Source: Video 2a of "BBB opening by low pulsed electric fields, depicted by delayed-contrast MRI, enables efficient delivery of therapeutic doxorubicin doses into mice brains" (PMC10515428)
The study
The authors test whether low pulsed electric fields, applied through plate electrodes on the intact skull of mice, can open the blood-brain barrier to the chemotherapy drug doxorubicin. Alongside, they measure in culture how doxorubicin affects two glioma cell lines, mouse GL261 and human U87.

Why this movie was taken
It is the no-drug control for the U87 line; companion videos show U87 with 200 nM and 800 nM doxorubicin. Cells were seeded at 2,000 per well in 96-well plates and imaged in an Incucyte system at 37 °C and 5% CO2, every 3 h; the software measured confluence (percentage of area covered). Single greyscale panel; no fluorescent marker is mentioned. The printed clock runs from 4 d 6 h to 4 d 21 h; whether it counts from seeding, drug addition or start of imaging is not stated. Few frames are distinct. Scale bar 400 µm; field 1.75 x 1.29 mm. The cell line is known from the caption and file order, not printed in the frames.

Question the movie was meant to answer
How do the number, shape and coverage of untreated U87 cells behave over this period?

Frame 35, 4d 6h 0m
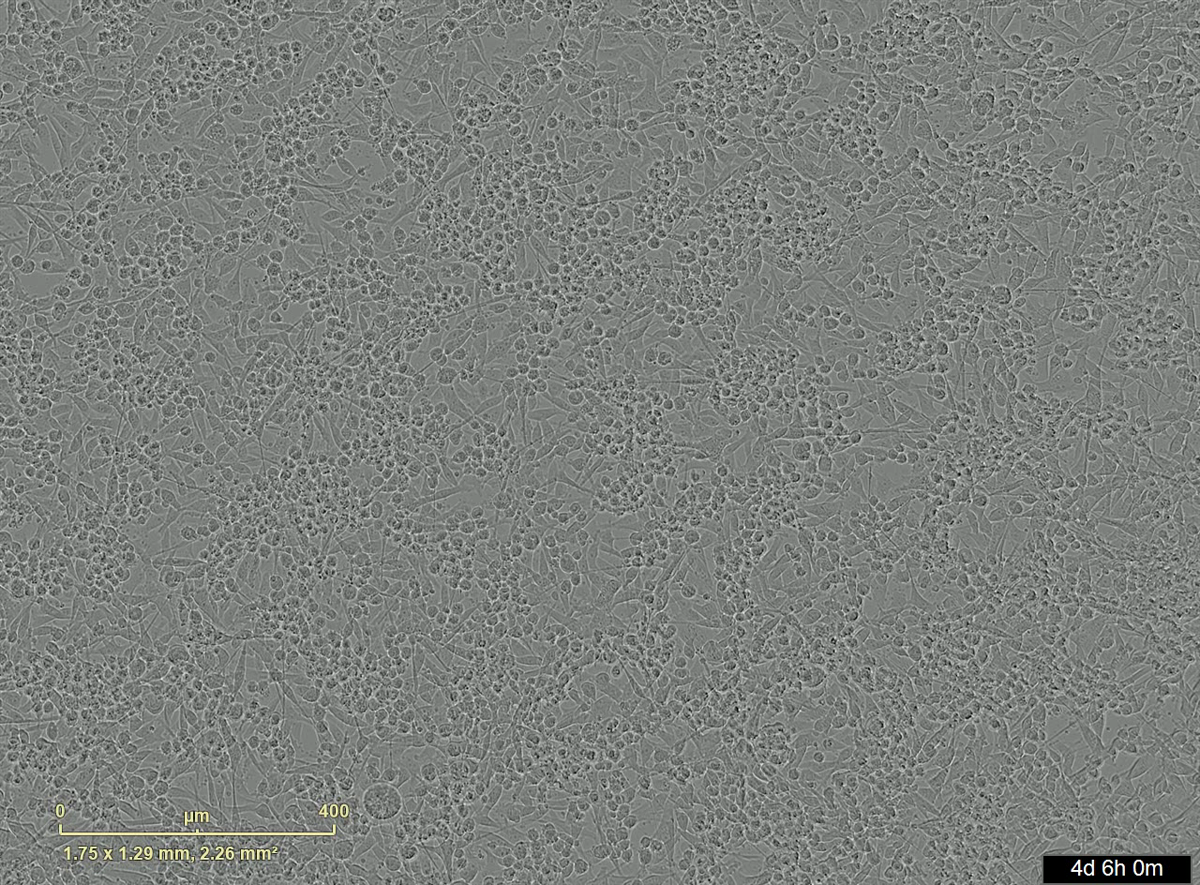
U87 is a human glioblastoma line whose cells grip the culture plastic through integrin adhesions, crawl on thin actin-driven processes, and round up briefly to divide. Contact restrains their growth poorly, so crowded cells can heap up instead of settling into a smooth sheet. Doxorubicin, which traps topoisomerase II on DNA and causes breaks, is absent here, so this well shows what crowding, division and nutrient use do on their own, the baseline for the drug-treated wells.

The population has already expanded several-fold: at clock zero this well held some 400 to 550 attached, already spread cells in view, with open plastic between them, and sampled counts now suggest two to three thousand. That would average a doubling in roughly 40 h or a little more, slower than the 29 h reported for U87 [PMC3547712], though cells hidden in piles make the present count a minimum. Flat, spindle-shaped and polygonal cells form a nearly continuous layer, many with long tapered processes, although small cell-free gaps remain. Among and apparently on top of them, rounded cells gather into clusters and winding bands. There are too many for mitosis alone to be a likely explanation; most are probably weakly attached cells piled on their neighbours, with some dividing or dying. Dark granules in the densest clusters could be blebs or debris from dying cells, but without a viability marker, transmitted light cannot settle this. With so little bare surface left, confluence will poorly register further growth by piling up.

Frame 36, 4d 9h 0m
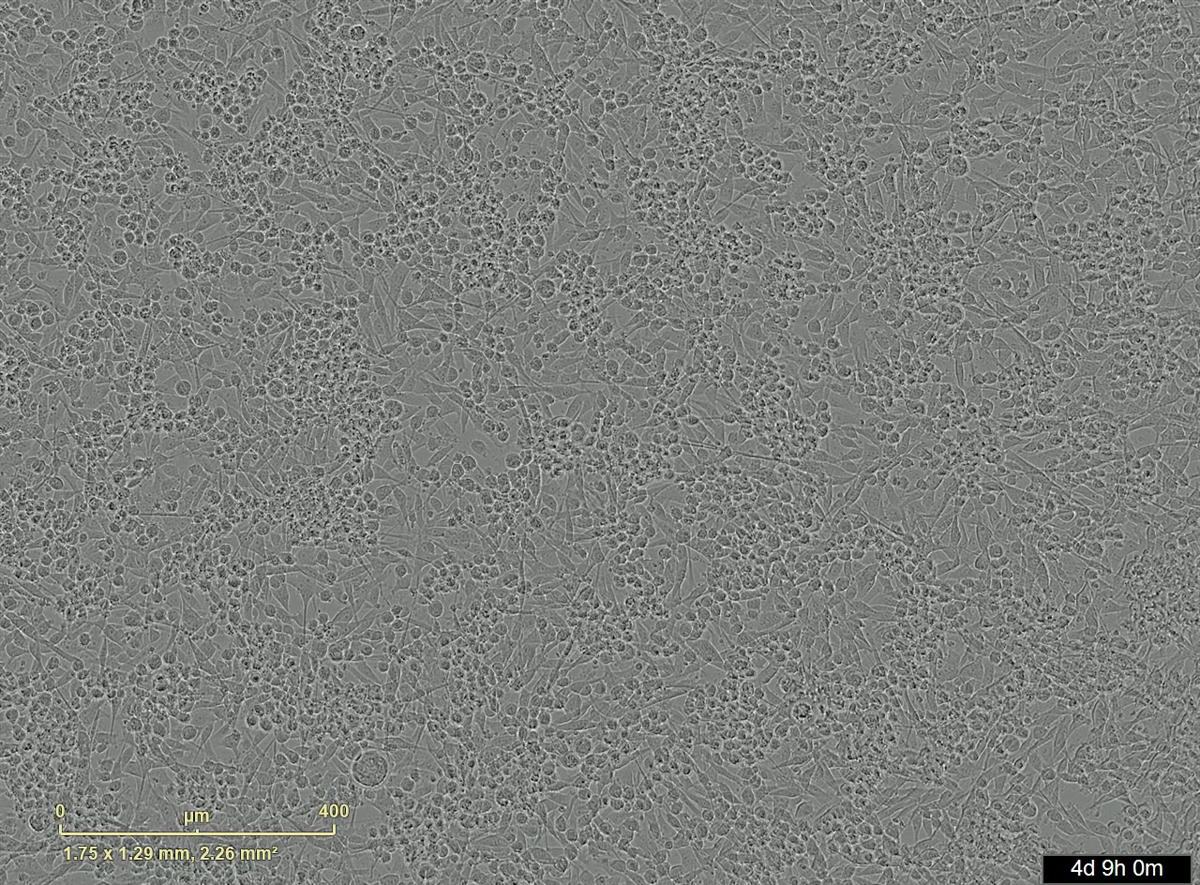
The U87 layer keeps rearranging without visibly gaining or losing coverage. Flat, spindle-shaped cells still form most of the floor, and small gaps persist in changed positions. Meanwhile the rounded cells regroup: the clusters and bands have new outlines, and one granular mound toward the right side of the field looks more compact, although contrast sharpened over this interval in the drug-treated wells too, which makes granules and edges stand out more. Crawling by the attached cells and passive shifting of loosely held ones probably both contribute. A companion well on the same clock moved by only about 20 µm as a whole, so repositioning of the field probably explains only part of the change.

At the 29 h doubling reported for U87 [PMC3547712], 3 h would add less than a tenth, too little to judge by eye here. One unusually large, smooth-edged sphere, about 50 µm across, lies near the lower left and has moved some 50 µm since 4d 6h. It can be followed back through every image to 3d 15h, wandering tens of micrometres at a time. A sphere that lasts 18 h is not an ordinary mitotic cell, and its wandering suggests it is only loosely attached; it could be a polyploid giant cell, which untreated U87 cultures can contain [PMC9865596], or a tight cell cluster. Granular, rounded cells remain in the clusters, but no increase in death is evident.

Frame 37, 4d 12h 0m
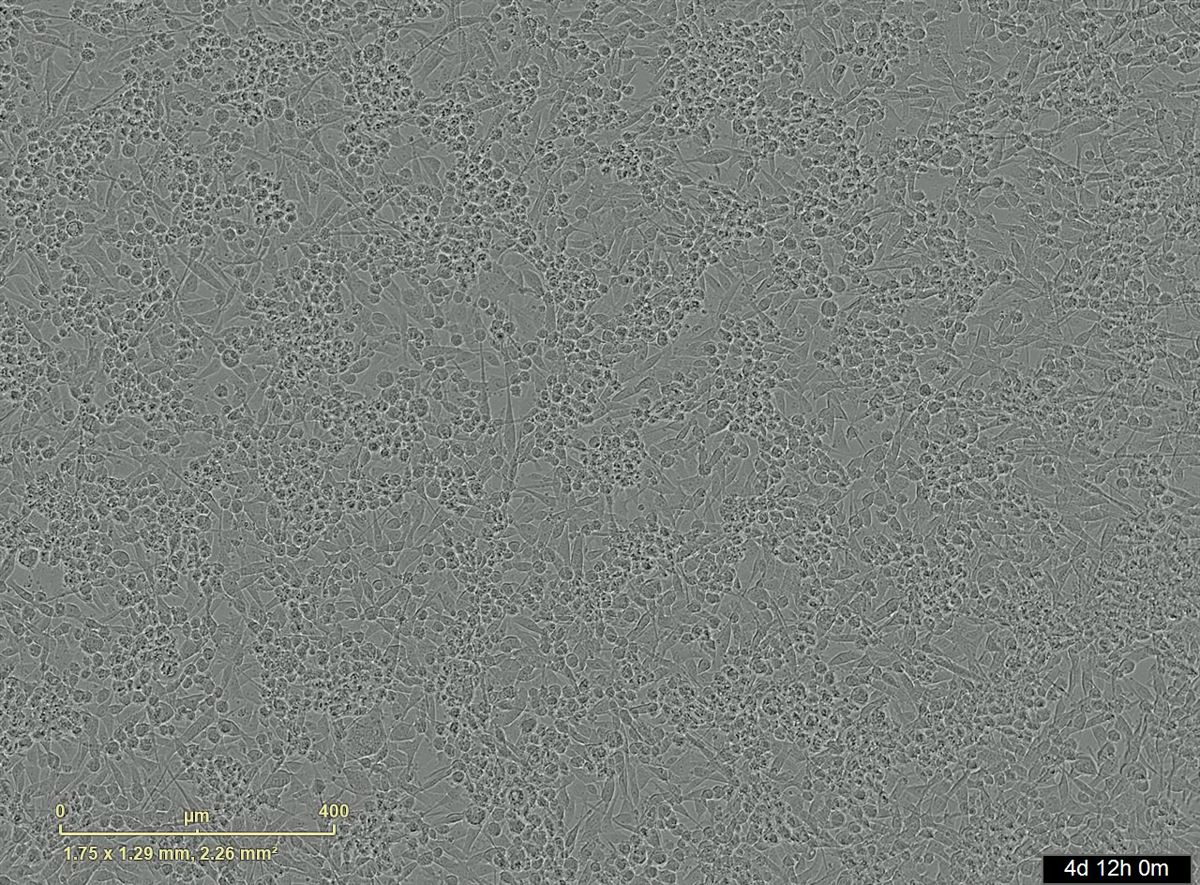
The U87 cells are still sorting into crowded clusters and flatter, spread regions, with no clear change in coverage. Near the centre, about where looser mounds lay 3 h ago, rounded cells are now gathered into grape-like mounds, one about 90 µm across, and a curved band partly enclosing a patch of spindle-shaped cells. Flat cells and small bare gaps lie between, and one greatly elongated cell stretches roughly 200 µm from tip to tip, its straight outline suggesting that it is anchored at both ends and probably under tension.

Cell-cell adhesion, probably cadherin-based, could hold crawling cells together once they meet, while loose cells drift and settle onto existing piles. Division could enlarge the mounds too, but no individual division can be followed at this spacing. Dark granules persist without a convincing rise in death.

The large sphere near the lower left is gone. About 50 µm from its last position, in the direction it had been travelling, lies a broad, flat, granular cell some 60 to 70 µm across that was not there before. The sphere probably settled and spread into this cell, which would make it a living giant cell able to re-attach and not a corpse; but the 3 h gap leaves room for it to have drifted away and for another cell to lie there.

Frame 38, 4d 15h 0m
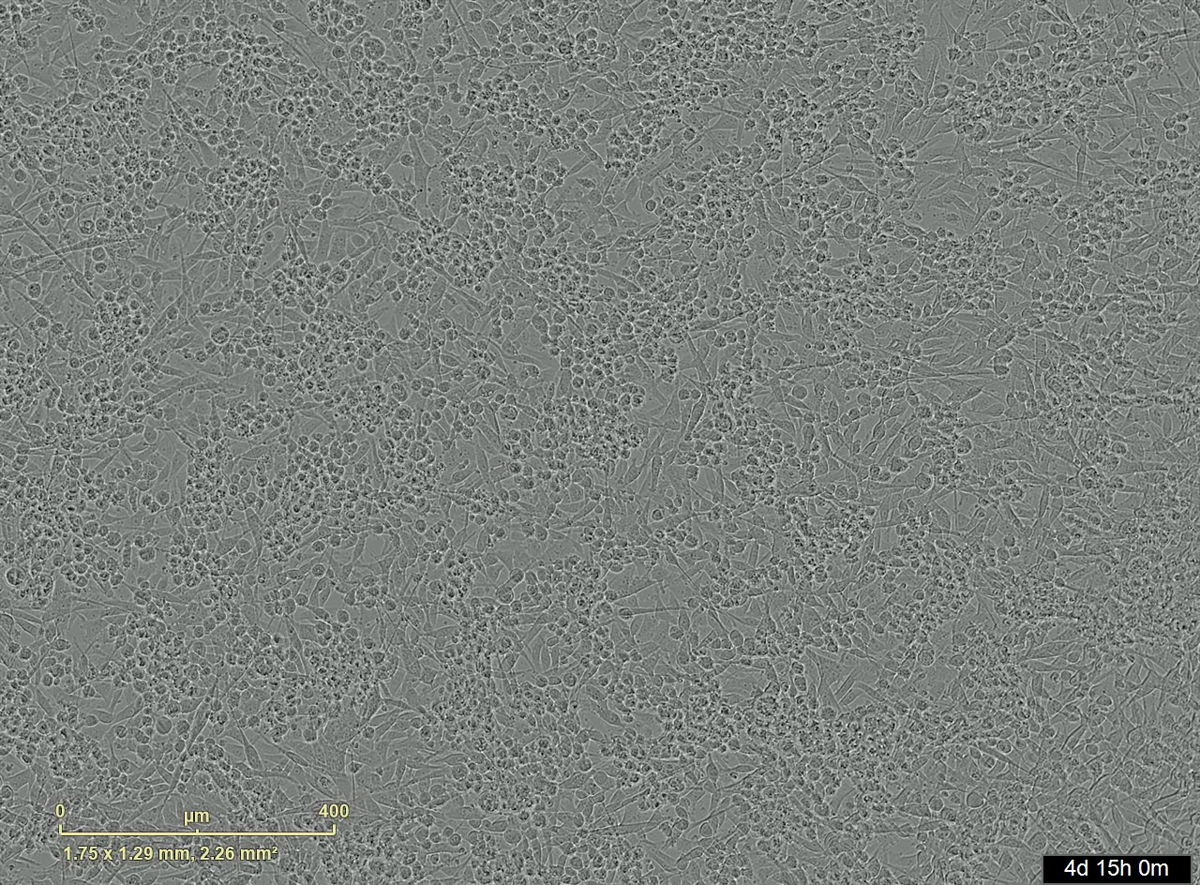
The U87 culture keeps its patchwork of piled and spread cells, with no convincing net change in coverage. In the lower right, a broad belt of rounded, granular cells occupies roughly the same place as 3 h ago, although its outline and the smaller clusters above it have changed. That suggests that the larger piles outlast the interval while their members and edges shift, as expected if cells adhere to each other and to the layer below. It makes wholesale drifting of loose cells less likely, at least for this belt, but individual cells still cannot be matched.

Between the piles, flat cells border small gaps, and spindle-shaped cells extend thin, straight processes, some near 100 µm long. These cells are evidently still anchored and probably probing or pulling across the remaining space. Dark granules remain concentrated in the piles, where crowding may limit attachment or nutrient access, but there is no clear wave of death or detachment.

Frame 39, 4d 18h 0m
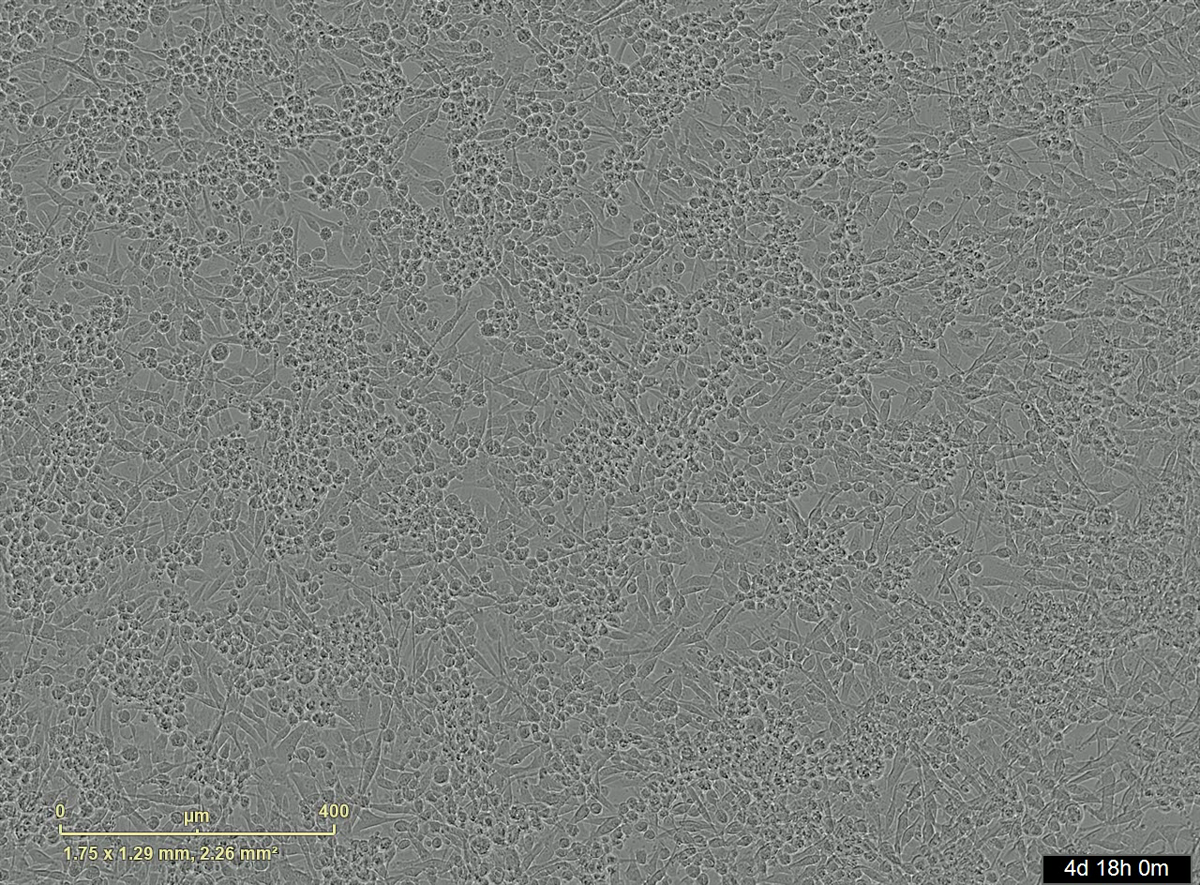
The U87 cells keep their larger piles while reshaping them, and coverage still shows no convincing change. The lower-right belt persists for another 3 h, which supports cohesion within it. Above it, granular patches that were partly separate now look more like one broad mass, while a mound near the centre sits some 45 µm from its earlier place. A companion well on the same clock shifted by about 20 µm as a whole over this interval, so the mound itself probably moved nearer 35 µm, or about 12 µm/h, within the range of crawling glioma cells. The belt's apparent slide in the same direction as the field is explained in part the same way. Spindle-shaped cells still bridge the spaces between piles and could be pulling them together.

Twelve hours have now passed. A population doubling every 24 to 36 h would have grown by roughly 25 to 40%, yet no such expansion is obvious. Either crowding and depleted medium have slowed division, or new cells are joining piles, where area cannot count them. Granules persist in the piles, without a clear wave of death.

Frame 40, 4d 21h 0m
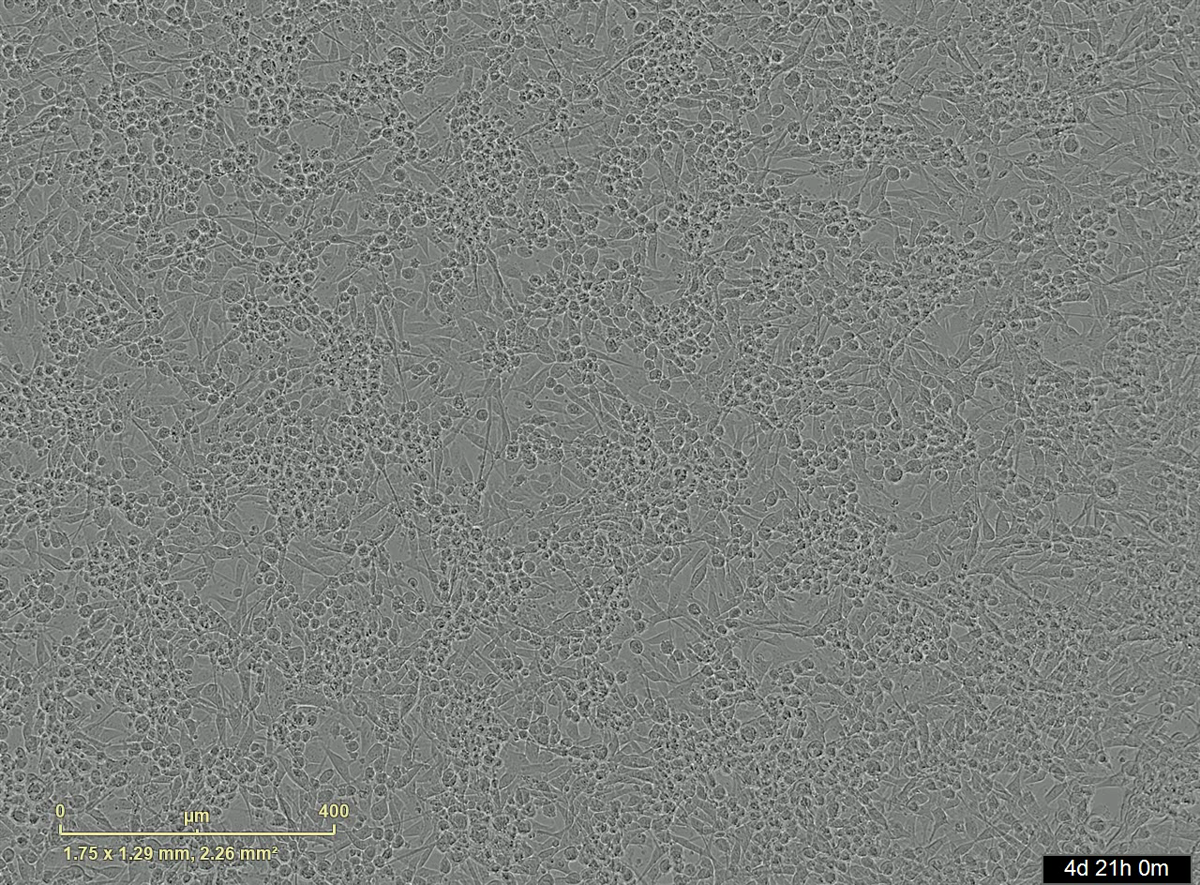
The U87 cells keep redistributing between piles and spread regions, again without a convincing change in coverage. Near the centre, rounded, granular cells still occupy a mound roughly 200 µm across. The lower-right belt has lost its sharp outline, and its former site now holds looser, more scattered cells. This weakens my earlier inference of cohesion within the belt: its contacts are probably reversible, letting members crawl away, respread or drift. The field moved by only about 10 µm in a companion well over these 3 h, too little to explain the loss.

Left of the central mound, thin processes about 150 µm long cross the sparser floor, and a small bare patch is visible near the lower-right corner. The attached cells therefore still leave some plastic uncovered while others pile up, consistent with cell-cell adhesion and contraction competing with spreading.

Across 15 h, this untreated culture stays dense and mixed in shape, without a clear wave of death, and smooth, apparently bare ground stays near 2% of the area. The piles turn over gradually: their pattern matches that of 3 h before about twice as well as that of 4d 6h. Near-constant coverage cannot distinguish slowed division from hidden growth in piles or division balanced by loss.

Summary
U87 glioblastoma cells grip the plastic, crawl on thin processes and divide. Contact restrains them poorly, so crowded cells pile up instead of forming an even sheet. At clock zero this well held some 400 to 550 spread cells in view; by 4d 6h sampled counts suggest two to three thousand, a minimum because piles hide cells. Flat, spindle-shaped cells formed the floor, with rounded cells clustered apparently on top and small gaps remaining.

Over the next 15 h the cells kept this organisation but changed its pattern. Clusters had new outlines by 4d 9h, and loose central mounds became grape-like by 4d 12h. A lower-right belt persisted through 4d 15h and 4d 18h, then loosened by 4d 21h, so its contacts are probably reversible. Pile positions partly persisted over 3 h and were largely replaced over 15 h. Field shifts of about 7 to 22 µm between images, estimated from a companion well, explain only part of this. Long processes and bare patches remained to the end. Adhesion, crawling and contraction probably compete with spreading, with drift of loose cells adding to it. No wave of death was evident.

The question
The movie answers largely for coverage and shape, less for number. The recording starts at 0d 0h with separate spread cells on open plastic; coverage rises steadily and is nearly complete by about 4 d. From 4d 6h to 4d 21h it is saturated, with smooth, apparently bare ground only about 2% of the area. Shape goes from mostly separate spindle-shaped and polygonal cells to a mixture of spread cells and rounded, piled ones. Number rises about five-fold before 4d 6h by rough counts; afterwards piling and 3 h spacing prevent counting or following divisions, so slowed division, hidden growth and division balanced by loss all remain possible. In the companion wells on the same clock, the 200 nM culture is still a sparse, spindle-shaped network covering roughly two thirds of the area and slowly filling, and the 800 nM well holds scattered debris and a few elongated survivors. Against these, the control's crowding and lack of emptying are clear, but its confluence has stopped reporting growth by the final day.

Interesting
1. Rounded cells are abundant at every time in the last 15 h, too many for mitosis alone to be likely. They could be weakly attached survivors, dying cells or both. I am confident of their abundance, not their state. Annexin V with a viability dye, plus phospho-histone H3 for mitosis, would separate these.

2. Piles reshape within 3 h, and the belt seen at 4d 15h and 4d 18h loosens by 4d 21h, when the field moved only about 10 µm. Cells may exchange between piles and floor, but drift is an alternative; confidence is high for reshaping, low for exchange. Imaging every 5–10 min with sparsely labelled nuclei, then blocking N-cadherin or myosin II, would test this.

3. A sphere about 50 µm across near the lower left can be followed from 3d 15h to 4d 9h, wandering tens of micrometres between images. By 4d 12h it is gone and a flat, granular cell 60 to 70 µm across lies close to its last position. It may be a polyploid giant cell that settled and spread; such cells exist in untreated U87 cultures [PMC9865596] and might matter for drug tolerance. Confidence is high that one sphere persisted, moderate that it became the flat cell, low that it is polyploid; a compact cluster is not excluded. Nuclear and membrane staining with DNA-content measurement would decide.

